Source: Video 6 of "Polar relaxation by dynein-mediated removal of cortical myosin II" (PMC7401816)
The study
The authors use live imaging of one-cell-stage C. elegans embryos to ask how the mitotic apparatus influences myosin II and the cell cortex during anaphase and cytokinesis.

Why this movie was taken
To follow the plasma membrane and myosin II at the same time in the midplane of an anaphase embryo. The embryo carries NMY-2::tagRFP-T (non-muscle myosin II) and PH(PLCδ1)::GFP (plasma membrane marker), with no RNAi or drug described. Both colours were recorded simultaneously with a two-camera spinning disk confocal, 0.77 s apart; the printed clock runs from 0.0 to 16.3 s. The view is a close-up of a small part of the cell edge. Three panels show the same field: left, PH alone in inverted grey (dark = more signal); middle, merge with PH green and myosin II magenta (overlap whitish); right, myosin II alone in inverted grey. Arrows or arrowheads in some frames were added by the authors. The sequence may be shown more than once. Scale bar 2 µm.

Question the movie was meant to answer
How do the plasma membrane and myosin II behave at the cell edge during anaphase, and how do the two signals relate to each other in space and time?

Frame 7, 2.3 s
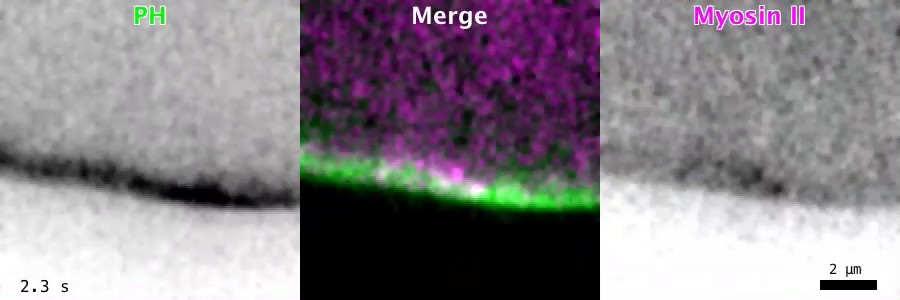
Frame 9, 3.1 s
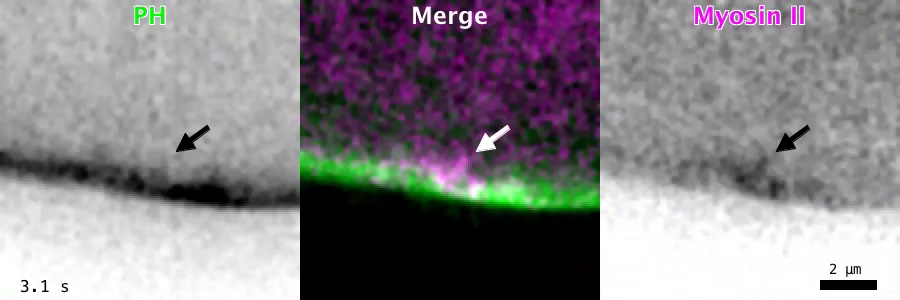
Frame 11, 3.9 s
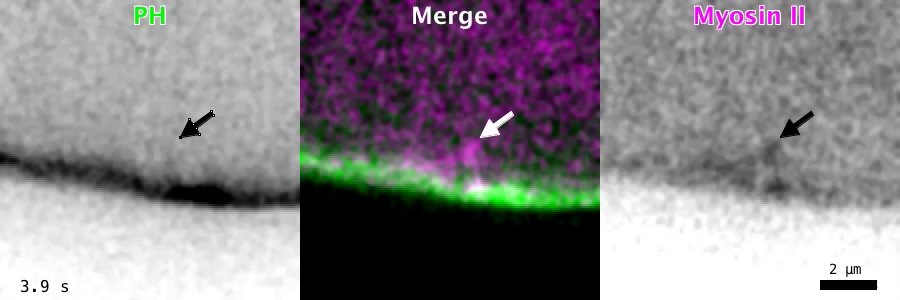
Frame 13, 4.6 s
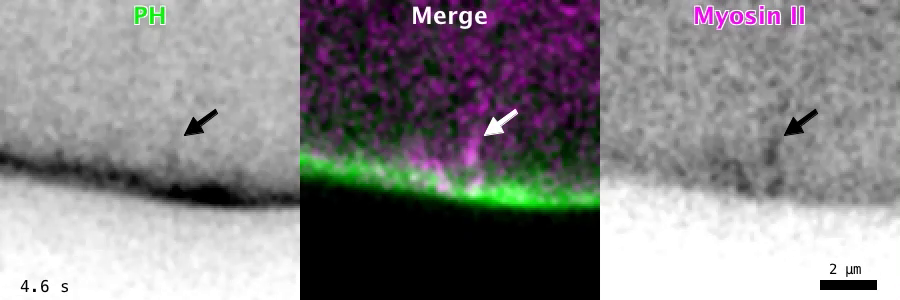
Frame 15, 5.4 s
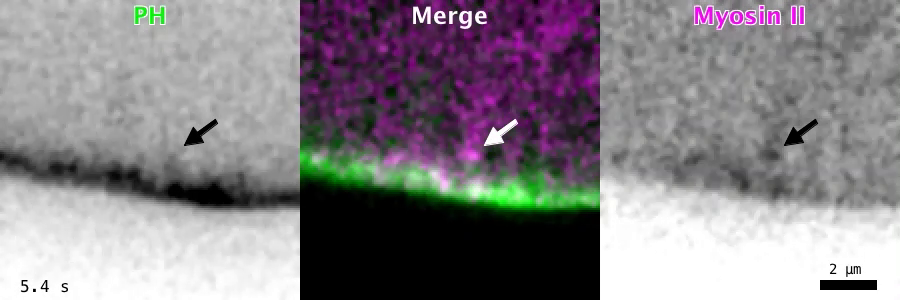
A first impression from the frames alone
Myosin leaves the cortex before a clear membrane protrusion appears. Seen: NMY-2 projects inward at 3.1 s and lies well inside the cell at 3.9 s. PH stands clearly beneath it only from 4.6 s, about two time points later. Inference: the inward load may act first on the actomyosin layer and reach the membrane later, whereas a simple invagination would carry myosin passively. If so, cortical myosin could be removed without much membrane loss. Caveat: a thin tube carries little PH, so the delay may reflect detection.

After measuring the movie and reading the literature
Myosin tips a membrane finger; no proven delay
In one event in one dividing worm embryo, a myosin spot is pulled inward near the tip of a thin membrane finger; the membrane becomes detectable about one frame (under 0.8 s) after the myosin, and this single dim event cannot show whether that small gap is real or a limit of detection.

What cannot be tested comes first: the movie holds one myosin-tipped event (1 of 1), the other PH/myosin movie gave none (0 of 1, weak scan), and there is no second membrane marker. A general order of events cannot be established here.

In anaphase the worm zygote's surface is pulled inward at small points. After removing duplicate frames and straightening the edge, myosin II rises above control columns at 3.1 s, about 1.4 µm from the outer edge (z 3.5-4.2), and reaches about 2 µm by 3.9 s. The first reader was right about that.

The membrane half is only partly right. PH is above control along the shaft at 3.9 s (z about 3), aligned with myosin, and near the tip only at 4.6 s. So the gap is about one time point, not two, for the shaft. Is even that gap real? At a fixed position the two curves coincide. When the measurement follows the structure sideways, PH reaches half-height 0.6-0.8 frame after myosin in 5 of 5 overlapping depth bands, although two have an ambiguous myosin crossing, while whole-curve fits still span -0.5 to +0.7 frame. This second test went against my first reading and I raised the probability of a true short lead to 0.2. A two-frame lag reproduces the tracked data in 0.7-10% of simulations. At 3.1 s the missing membrane amounts to 1.2-1.5 sd of what myosin predicts. That early myosin also lies 0.2-0.25 µm to the side of the later finger and may be another object.

The robust result is spatial. For this event myosin extends to 2.5 µm, while PH fades beyond 2.0 µm, long after onset. Dim membrane at the tip is therefore a standing feature, whether from a thin tube or from a real lack of membrane, and it can mimic a delay. The other marked finger has strong PH with little myosin (z 5.9 versus 2.1 at 10.8 s), so myosin at the tip holds for 1 of 2 fingers.

The source paper already reports this spatial arrangement for both fingers in Fig. 3A and the text, and the review history repeats it. No timing is given in the passages read. Redemann 2010 is the nearest other paper opened.

Seen: a myosin-tipped membrane finger, and membrane detected about one frame after myosin. Untested: whether that gap is real, what pulls, and whether force reaches actomyosin before membrane. The proposed interpretation is not supported, though a lead under one frame is not excluded.

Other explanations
1. Myosin truly precedes membrane by up to about one frame. About 20%. For: tracked half-rise and 3.1 s shortfall above. Against: one event; shortfall 1.2-1.5 sd; whole-curve fits include zero.
2. The two-frame delay as written. About 2%. Against: PH detected at 3.9 s in three bands; a simulated 2-frame lag fits in 0.7-10% of runs after tracking. For: near the tip PH is first clear at 4.6 s.
3. The 3.1 s projection is a different object, a bulge of the adjacent myosin patch or a cluster entering from the side or another plane. About 6%. For: it lies 6-7 px (0.2-0.25 µm) left of the finger at 3.9 s and the patch beside it dims at that moment. Against: it looks like a continuous stalk. If true, the whole apparent lead vanishes, since at fixed x no consistent lead is seen.
4. Noise or compression: rejected for the sustained event in both channels. Frames 1-5 are smoothed by compression, so fainter earlier PH cannot be judged.

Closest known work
PMC7401816 (opened; source and nearest): the same event, reported as an invagination led by a myosin particle, with separate myosin-only and membrane-only particles. Left as new: only an unproven lead of under one frame.
PMC2924899 (Redemann 2010, opened by keyword): PH::GFP invaginations pulled toward poles, 3.4 per posterior pole untreated, 42 after partial nmy-2 RNAi. Same membrane fingers; no simultaneous myosin/membrane timing in passages read.
Tse et al. 2011: not found by search, known only through the source and review history: anillin-marked invaginations, infrequent in controls, retracting within seconds.
PMC9799973 and PMC8832490: search openings only, not opened; polar relaxation via ECT-2, and actomyosin-assisted nanotube pulling; neither opening concerns this timing.

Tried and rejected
Duplicate frames removed. Large drift or bleaching: none. Channel timing offset: cameras simultaneous. Lateral misregistration: peaks agree to 1-2 px in most frames. Positive control for PH: the arrowhead finger reaches z 5.6-5.9 at 10.8 s with myosin z 1.1-2.1. Fixed-x lag: favoured zero, but it misses the early myosin at x 163, so it was redone with tracking. Shallow 32-44 px band: uninformative. PH scan noise: several single-time-point hits reach z 3.1-4.4, including one at 3.1 s elsewhere (x 96-102, z 3.7), so a single PH value near z 3 is weak alone; at the site it is followed by sustained signal. Limits: n=1, positions chosen after seeing the event, overlapping bands, control noise from the same field, 8-bit compressed display-scaled frames.

